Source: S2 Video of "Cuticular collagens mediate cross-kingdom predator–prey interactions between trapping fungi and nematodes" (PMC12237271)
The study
The authors use C. elegans genetics to ask which worm factors matter when the fungus's adhesive nets capture worms. One gene studied is nhr-66, which encodes a predicted nuclear hormone receptor (a transcription factor).

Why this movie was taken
It is part of a set of tests of the general physiology of nhr-66 mutants, here their tolerance of hypoosmotic stress. Synchronized day-1 adults are washed and placed in deionized water; no fungus is involved in this assay. Two panels, labelled in the frame: left, wild type (N2); right, nhr-66(yph413), a CRISPR STOP-IN mutant. Images are greyscale with no fluorescent marker; worms appear dark on a light background, many per field. The printed clock runs from 00:00:00 to 00:15:00, read as 15 min; about 451 distinct frames suggest roughly 2 s between frames (inferred). Scale bars 1000 µm.

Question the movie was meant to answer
How do adult worms of each genotype behave and look over time in deionized water, and do the two genotypes differ?

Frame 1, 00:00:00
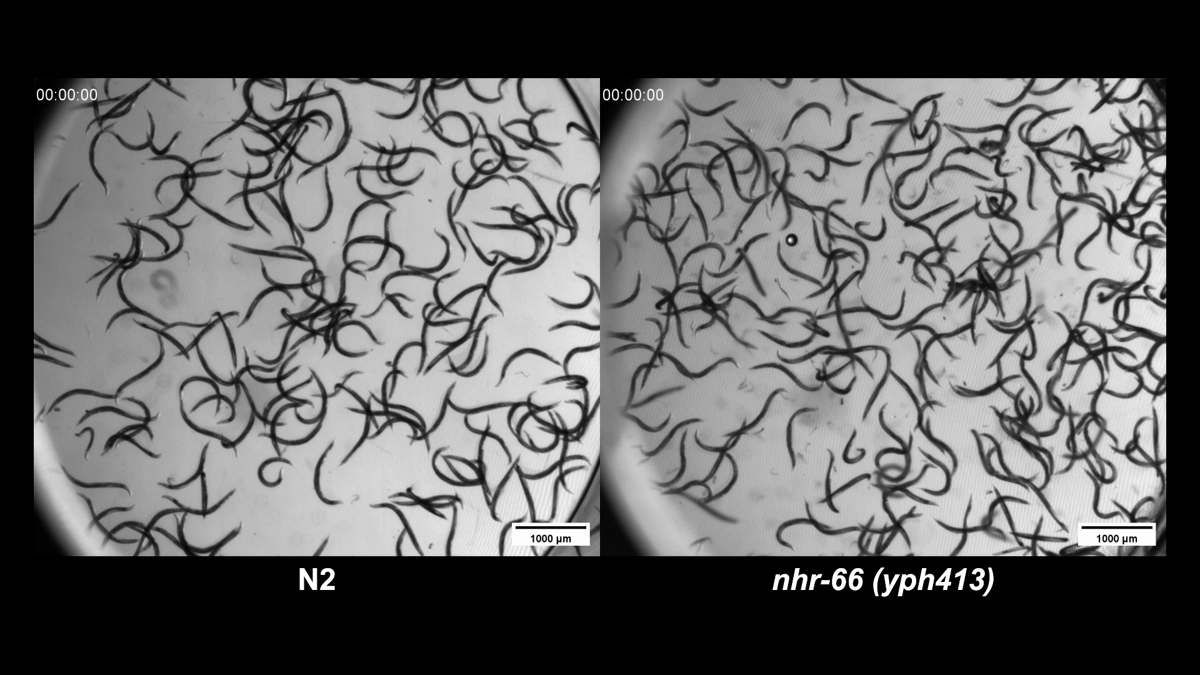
Each adult worm is a fluid-filled tube under pressure: a collagen cuticle made by the epidermis encloses body-wall muscle, gut and gonad, and internal turgor gives the muscles something to bend against. In deionized water the body fluids are far more concentrated than the surroundings, so water should enter by osmosis. From other work, the H-shaped excretory canal cell collects excess fluid and expels it through a duct and pore, while the cuticle and epidermis limit entry and swelling. Worms with failing excretory canals bloat, and severe swelling would be expected to stiffen or paralyse them. The assay therefore asks whether losing NHR-66, a predicted transcription factor, weakens any part of this system, barrier or pump; nothing here yet says which genes it controls.

At clock zero both genotypes look intact. The worms are slender, evenly dark and tapered at head and tail, many held in smooth C-shaped or S-shaped bends, as expected of swimmers whose dorsal and ventral muscles contract alternately. One still cannot prove they are moving. I see no obvious bloating or rupture in either population, though fine swelling would be hard to judge at this magnification. The mutants are more crowded, and worms overlap in both dishes, which probably reflects loading rather than physiology.

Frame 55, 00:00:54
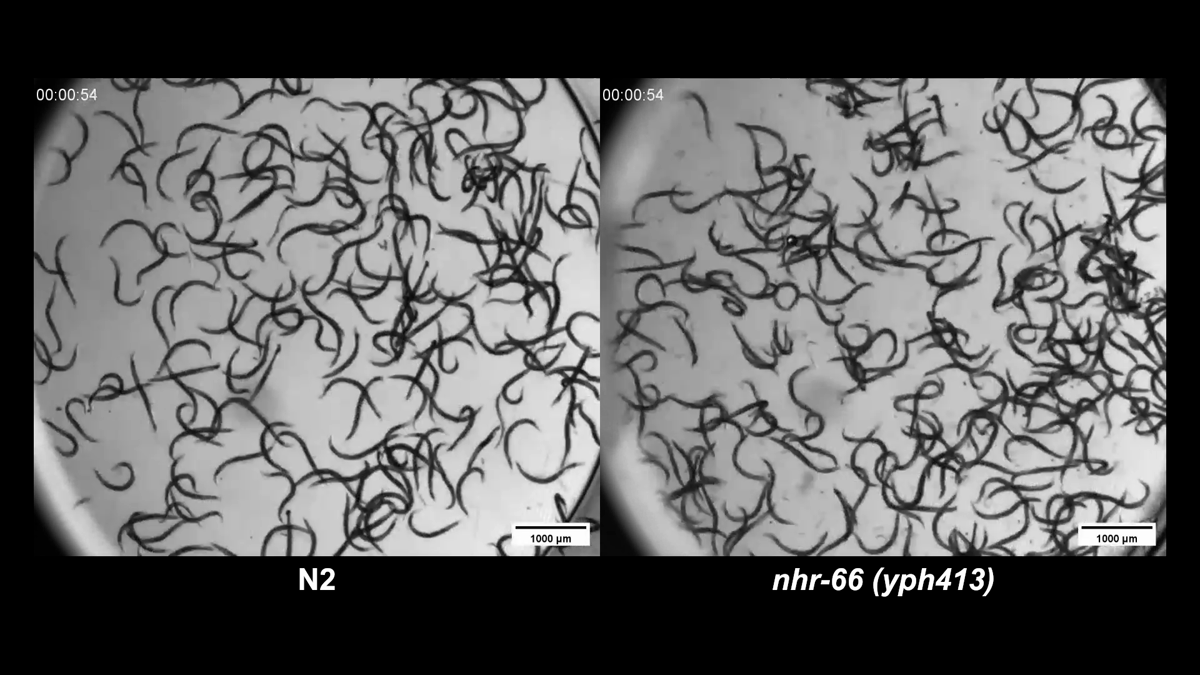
Both genotypes are swimming, which settles the doubt left at clock zero. Nearly every worm has changed place and posture. Body-wall muscle is therefore still being driven in alternating dorsal and ventral contractions, and internal pressure still supports bending. Drift alone would not rebend each body independently, and a small bubble in the mutant dish stays put while worms rearrange around it. In other work, worms thrash at roughly two bends per second in liquid, too fast for this sampling to give a beat rate.

Clumps of worms form and break up within seconds in both dishes, probably because swimmers collide and briefly tangle; the denser mutants tangle more. Some mutants end the interval in tight hooks or loops, but wild-type worms curl too, so I would not call this a genotype difference.

No worm is obviously swollen, rigid or burst. Nearly a minute of water entry has evidently not overwhelmed barrier or excretory pump in either strain, though slower swelling remains possible.

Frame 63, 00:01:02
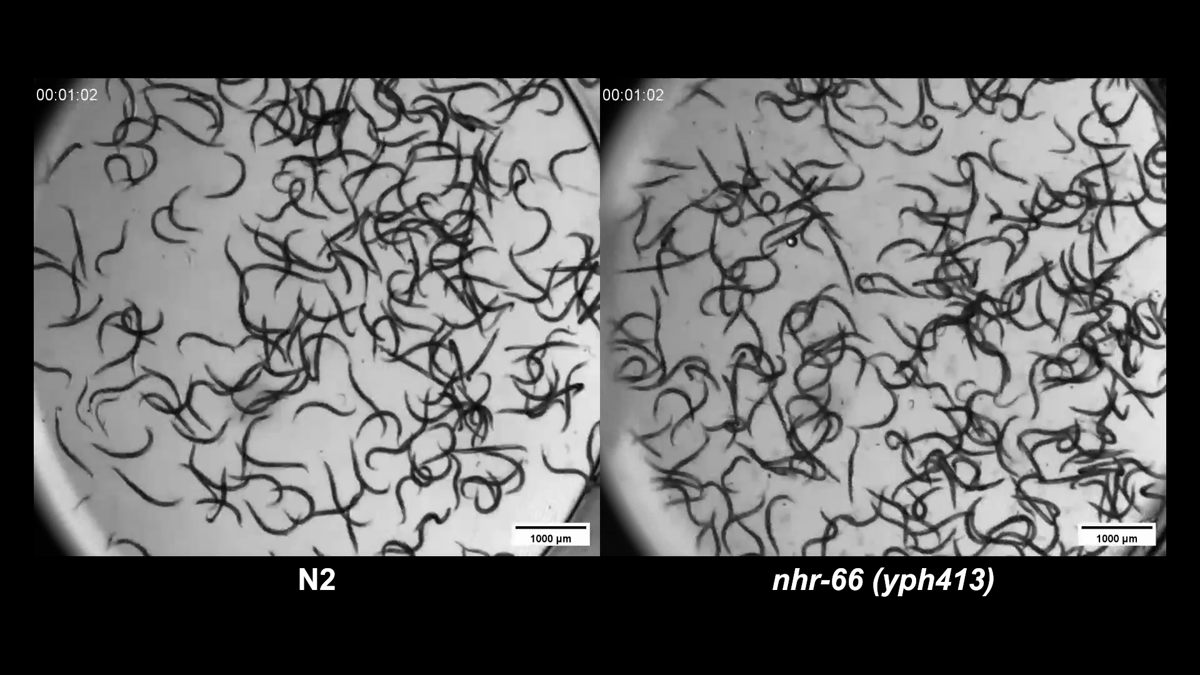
Both genotypes keep swimming vigorously, with almost no sign that osmotic load has begun to weaken them. Body shapes span open C's, S's, tight hooks and nearly straight forms in each dish, and the mix is reshuffled every second or two, so motor neurons are still driving dorsal and ventral muscle. In other work, cholinergic neurons excite one side while GABAergic neurons relax the opposite side; a worm losing that alternation, or too swollen to bend, should hold one shape. One mutant near the dish edge may be doing so: it lies nearly straight at much the same angle from about 00:54 to 01:02 while others cross it. Eight seconds could be only a pause, and I find no comparable rigid worm in wild type, though individuals are hard to follow through the crowd.

The tangles remain short-lived: a dense mutant knot present at 00:54 has loosened within about a second, while others form elsewhere. That fits mobile swimmers crossing at different depths better than worms sticking together, though local water currents, including those they stir up, probably help shift them.

Width and darkness look unchanged in both, so eight more seconds establish no genotype difference.

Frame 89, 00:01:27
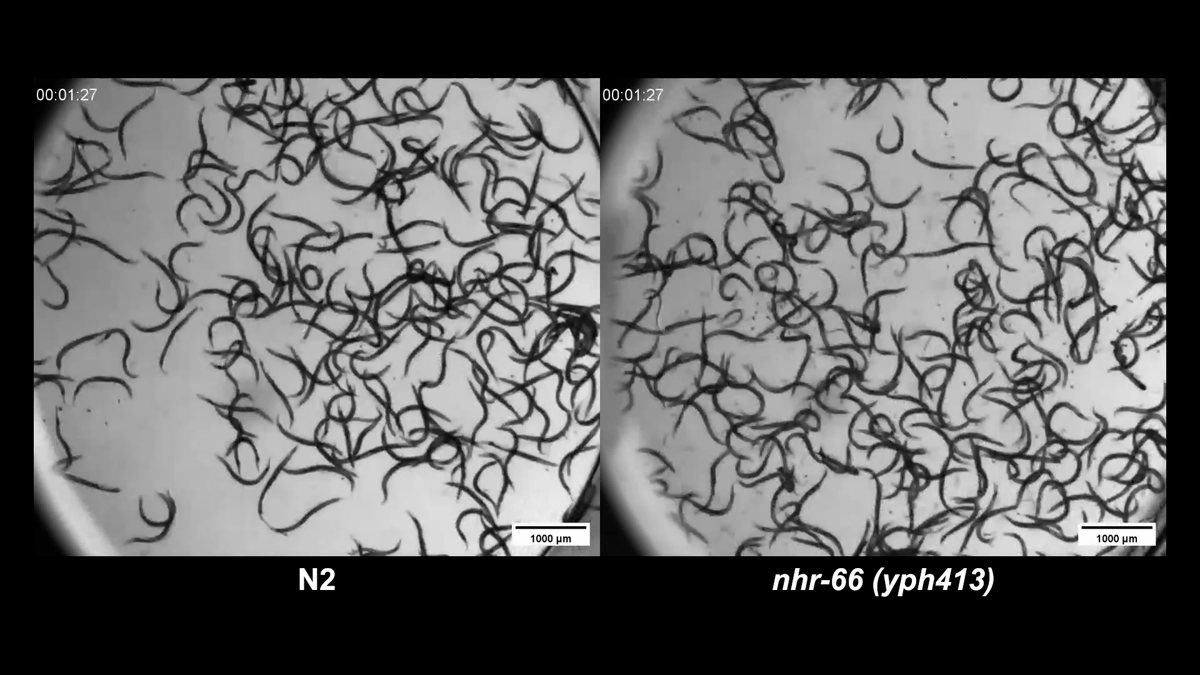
Most worms of both genotypes keep swimming through the first minute and a half in deionized water. They still redraw their C's, S's and loops from moment to moment, so body-wall muscle is contracting and the body wall bends freely. Two mutants are exceptions. The straight worm near the dish edge keeps its place and angle through 01:27, and another lies straight in the middle of the dish from about 01:11 while neighbours swim across it. In other work, adults that cannot clear incoming water stop thrashing and become rod-like (PMC4874355), so excess turgor is possible; wash injury or a pause would look the same, and a few wild-type worms also hold still.

From about 01:18 a tightly folded mutant below the bubble lies among egg-sized specks. It may be laying or leaking eggs, but their exit is not visible.

In the swimmers, water entry must be slow, balanced by excretion, or resisted by the stiff cuticle. Other work saw the excretory duct of dauer larvae pulse and expel fluid (PMC4874355); similar pulsing could help these adults, but the duct cannot be seen here. The dense wild-type tangle at the dish wall probably reflects collisions and flow.

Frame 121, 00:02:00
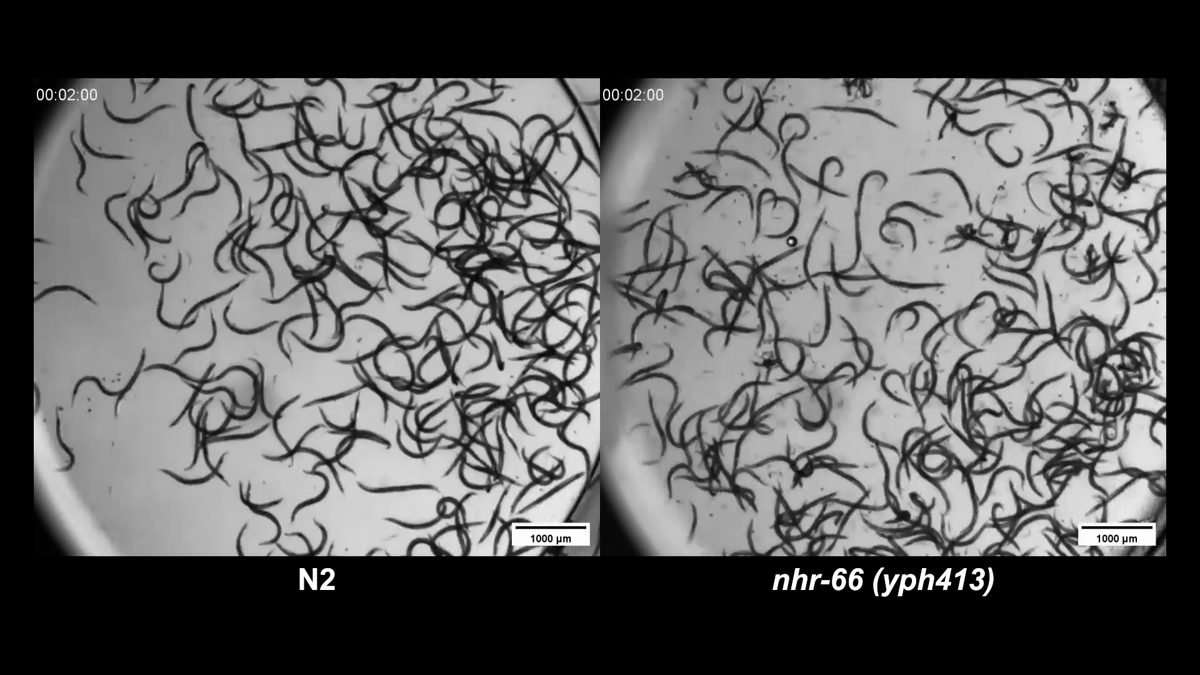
The first mutants now collapse, while wild type shows no such failure. At about 01:34 a ragged, dark, fan-like body appears in the upper mutant dish within two seconds. The clearest case is the straight mutant in the middle: it holds its line until about 01:58, and at 02:00 a short, folded, ragged body lies within its former length. A rigid worm that shortens so suddenly has most simply burst: its pressure escapes, the slack cuticle folds, and the dark fan is probably extruded gut or gonad. In other work, a hypoosmotically sensitive mutant becomes rod-like and then eviscerates, usually at the vulva (PMC4874355). The opening itself is too small to resolve here.

Most mutants and nearly all wild-type worms still pass between rings, C's and S's, so only a few have failed. The straight mutant near the dish edge stays straight and slender, which shows that a worm can be rigid for a while without bursting.

Wild-type worms thin out on their sparse side and crowd toward the opposite wall, probably carried by currents and collisions. Some lie briefly side by side; in other work, closely packed nematodes synchronise their undulations through contact, which could contribute.

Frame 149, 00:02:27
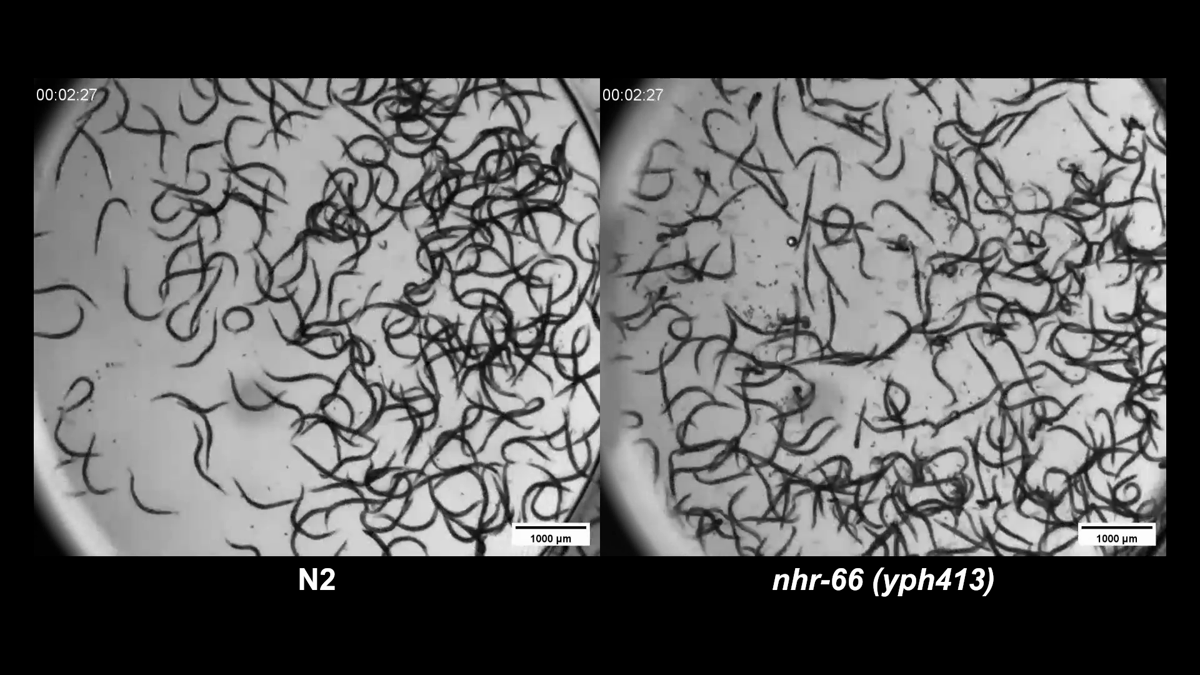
Ruptured mutants are now accompanied by eggs, and the genotypes have begun to differ. Two compact, folded mutants below the bubble, conspicuous from about 02:05, each lie beside a fresh cloud of egg-sized specks that spreads over the next ten seconds. The worm that folded at 02:00 and another to its side carry similar fans and specks through 02:24. A uterus emptied by the outrush of body fluid would produce this, although some eggs may have been laid beforehand. Free specks among the mutants have roughly doubled since the first minute, while few lie among wild type.

No wild-type worm has become compact or ragged. They still move between C's, S's and coils, so their body walls remain flexible. On their sparse side one bent worm stays near one spot for about fifteen seconds; a pause is the simplest reading.

Most mutants also keep swimming, so failure is individual rather than general. The edge mutant remains straight, and several others lie nearly straight near the bubble, possibly in the same rigid state. None looks wider than its neighbours, so stiffness precedes any swelling visible at this magnification.

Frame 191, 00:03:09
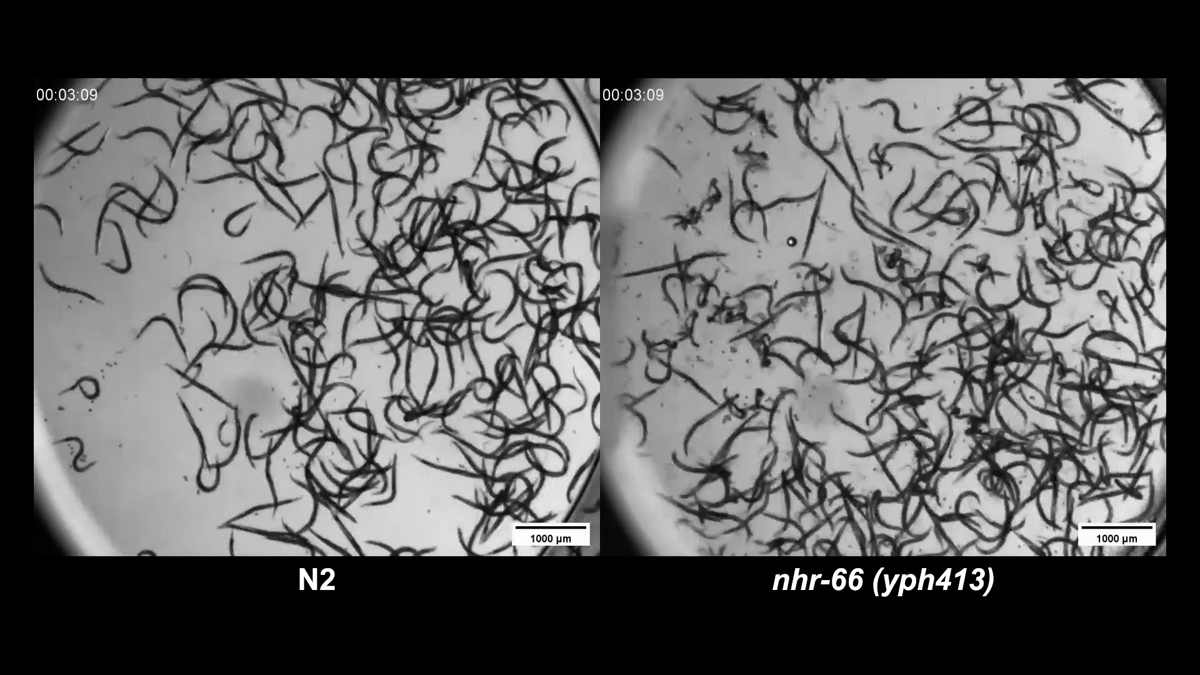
Most worms of both genotypes still swim at just over three minutes, but compact, ragged bodies are accumulating only among the mutants. By 03:09 roughly a dozen lie on their clearer side, many with eggs nearby, and they keep their kinked shape while neighbours bend past. This continues the collapses that began before 02:00 and is the first clear genotype difference.

Rigid mutants persist beside them. The straight worm near the dish edge has held its line for over two minutes, and another beside the bubble keeps nearly the same angle from about 02:27 to 03:09. The edge worm measures about 1.1 mm by 64 µm with no detectable widening, so pressure may be raising wall tension without visibly stretching the cuticle.

Some wild-type worms also hold still, for a different reason. At the sparse edge an intact worm settles into a hook from about 02:54, and egg-sized specks gather beside its body by 03:09. It is evidently laying eggs while it pauses. In other work, raised internal pressure promotes egg laying (PMC12633729), which water entry could cause here.

The dense wild-type knot seen around 02:42 has loosened by 02:55.

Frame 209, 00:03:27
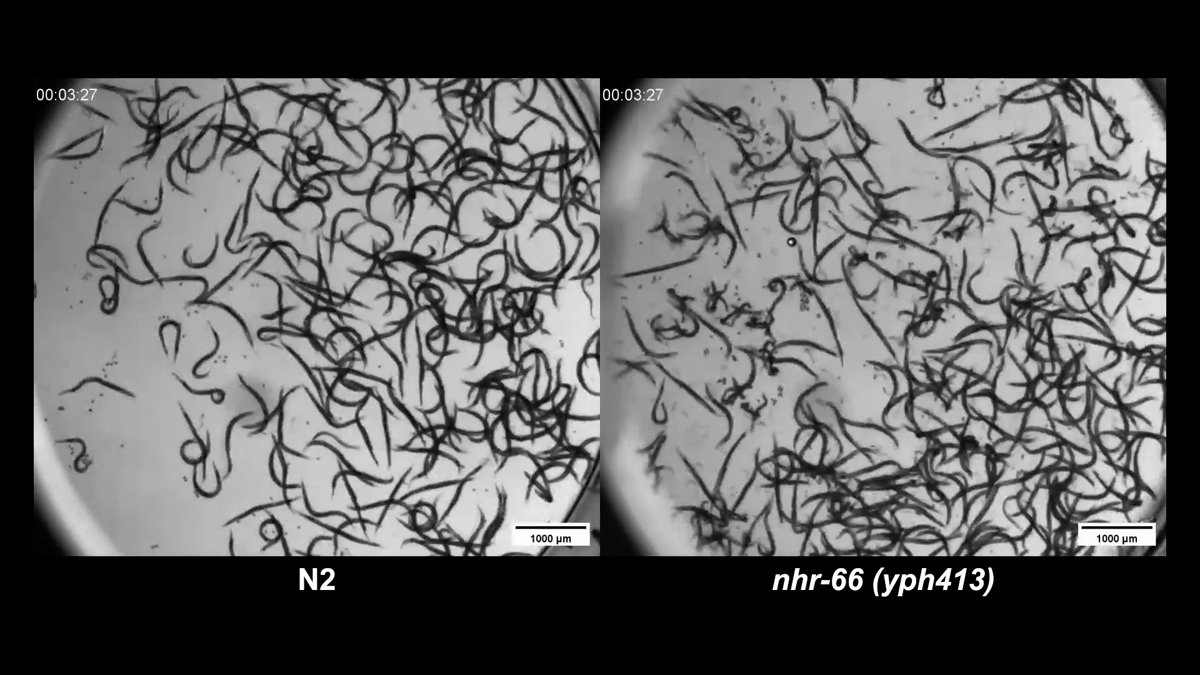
Swimming continues in most worms of both genotypes, while collapsed mutants multiply and the still wild-type worms prove healthy. The wild-type ring at the sparse edge holds its coil until about 03:19, then opens through a C to a shallow bend by 03:27, so its muscles and body wall still work. Its hooked neighbour stays in place, but the clump of eggs beside it grows, so that worm is probably laying rather than paralysed.

Among the mutants, compact and branched bodies with scattered eggs now occupy much of the clearer side, and no wild-type counterpart is visible. Their sharp kinks fit an emptied cuticle, because a worm under full turgor should resist folding. The straight worm beside the bubble is crossed by other bodies and cannot be followed securely. The straight mutant near the dish edge still holds its line, about two and a half minutes after I first noted it, with no measurable widening. It is best read as rigid but unburst.

Most worms are coping with the osmotic load, but failures are so far confined to the mutants.

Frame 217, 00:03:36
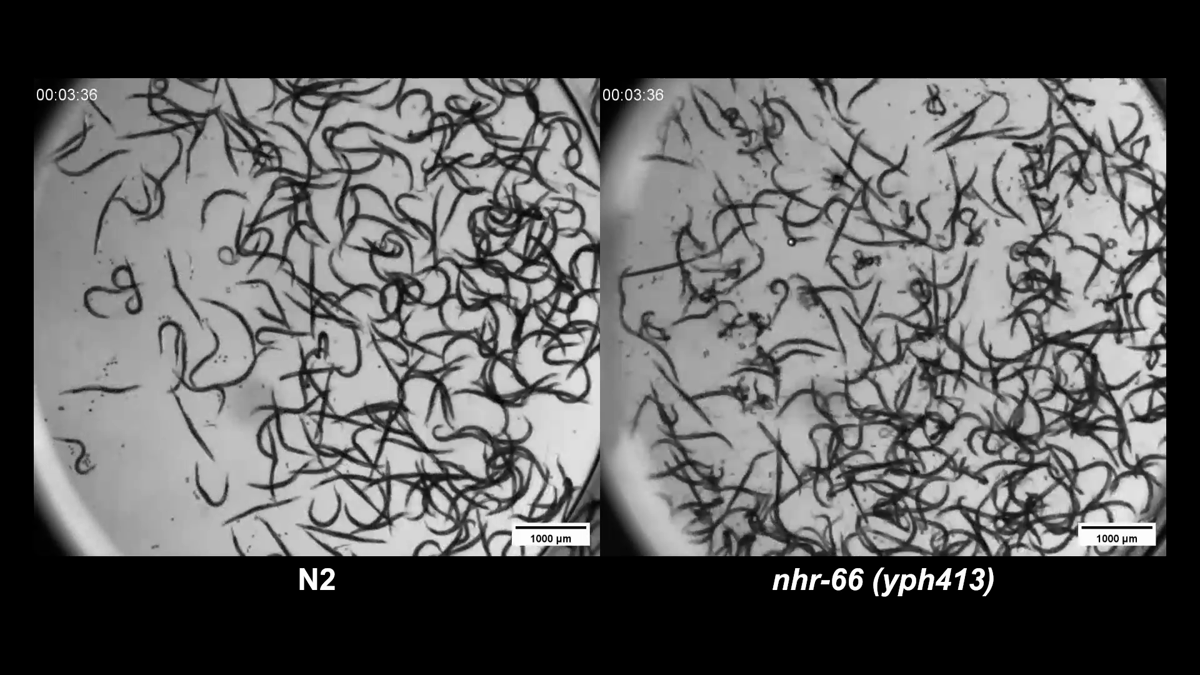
Most worms of both genotypes keep swimming, and over these nine seconds the pattern of failure does not change: ragged, folded bodies remain among the mutants and absent from wild type. The wild-type tangles show intact muscle best: the knot low on the crowded side loosens within about four seconds while others form nearby, and these give way to a whorl of curled bodies by 03:36. Such turnover needs worms that can still bend and pull free.

At the sparse edge, the wild-type worm that had uncoiled is now nearly straight but has barely moved. Its hooked neighbour keeps its curl around a clump of eggs, so prolonged stillness there goes with egg laying.

The straight mutant near the dish edge keeps its exact angle although other bodies cross it, and the collapsed mutants around it shift only slightly, pushed by swimmers. Rigid and collapsed worms thus lie side by side, as expected if individuals reach the same failure at different times. A shallowly curved mutant below the bubble also changes little, but nine seconds could be only a pause.

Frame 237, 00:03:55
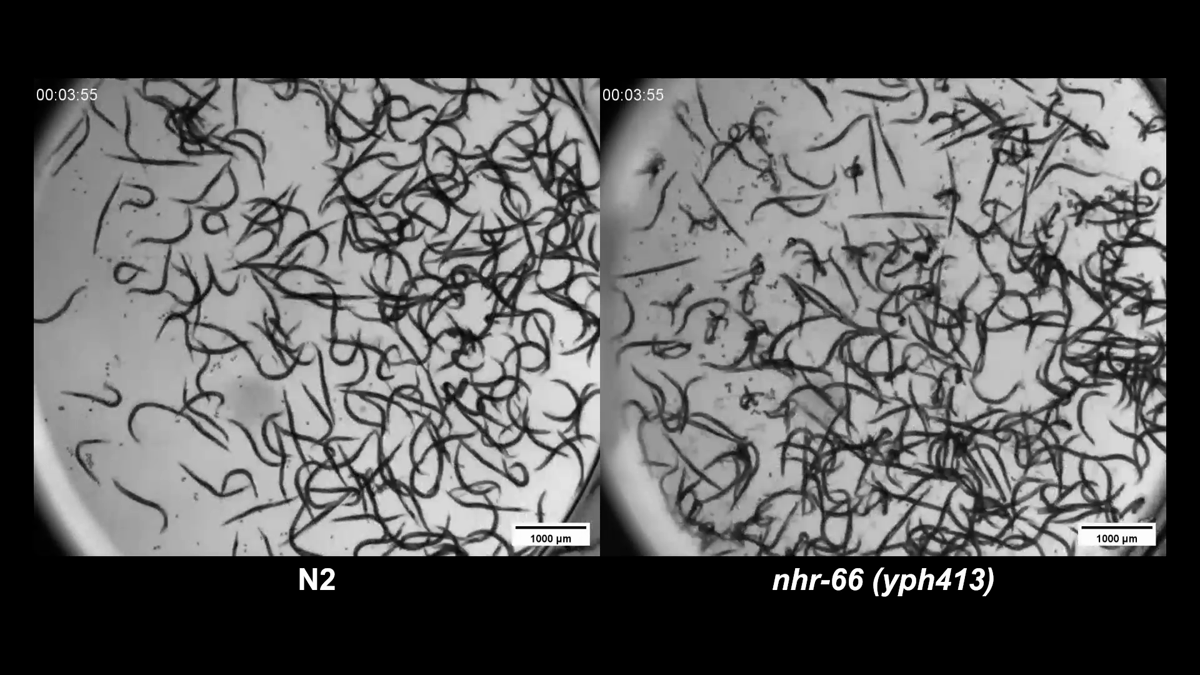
The gap between genotypes is now plain. By 03:55 compact, ragged mutants are scattered from the upper dish to the bubble and near edge, many with eggs beside them, whereas I find no collapsed wild-type worm. Several mutants lie straight in the clearer water, and the edge mutant still holds its line. Given the mutants that have already gone from straight to folded, these straight worms are probably at risk rather than merely caught between bends. Many other mutants still form smooth C's and S's.

Wild-type worms stay flexible. The hooked worm at the sparse edge opens by about 03:43 and leaves about eight eggs where it lay, and a bent worm lies there again at 03:55. Its pause therefore accompanied egg laying, not osmotic paralysis. In the crowd, a tangle of nearly parallel bodies at 03:45 has dispersed by 03:48, and another at 03:51 loosens by 03:55.

One wild-type worm near the opposite part of the sparse edge is different. It has unbent by stages since about 02:27 and is now almost straight, with one end apparently fixed in place. That could be the start of rigidity in wild type.

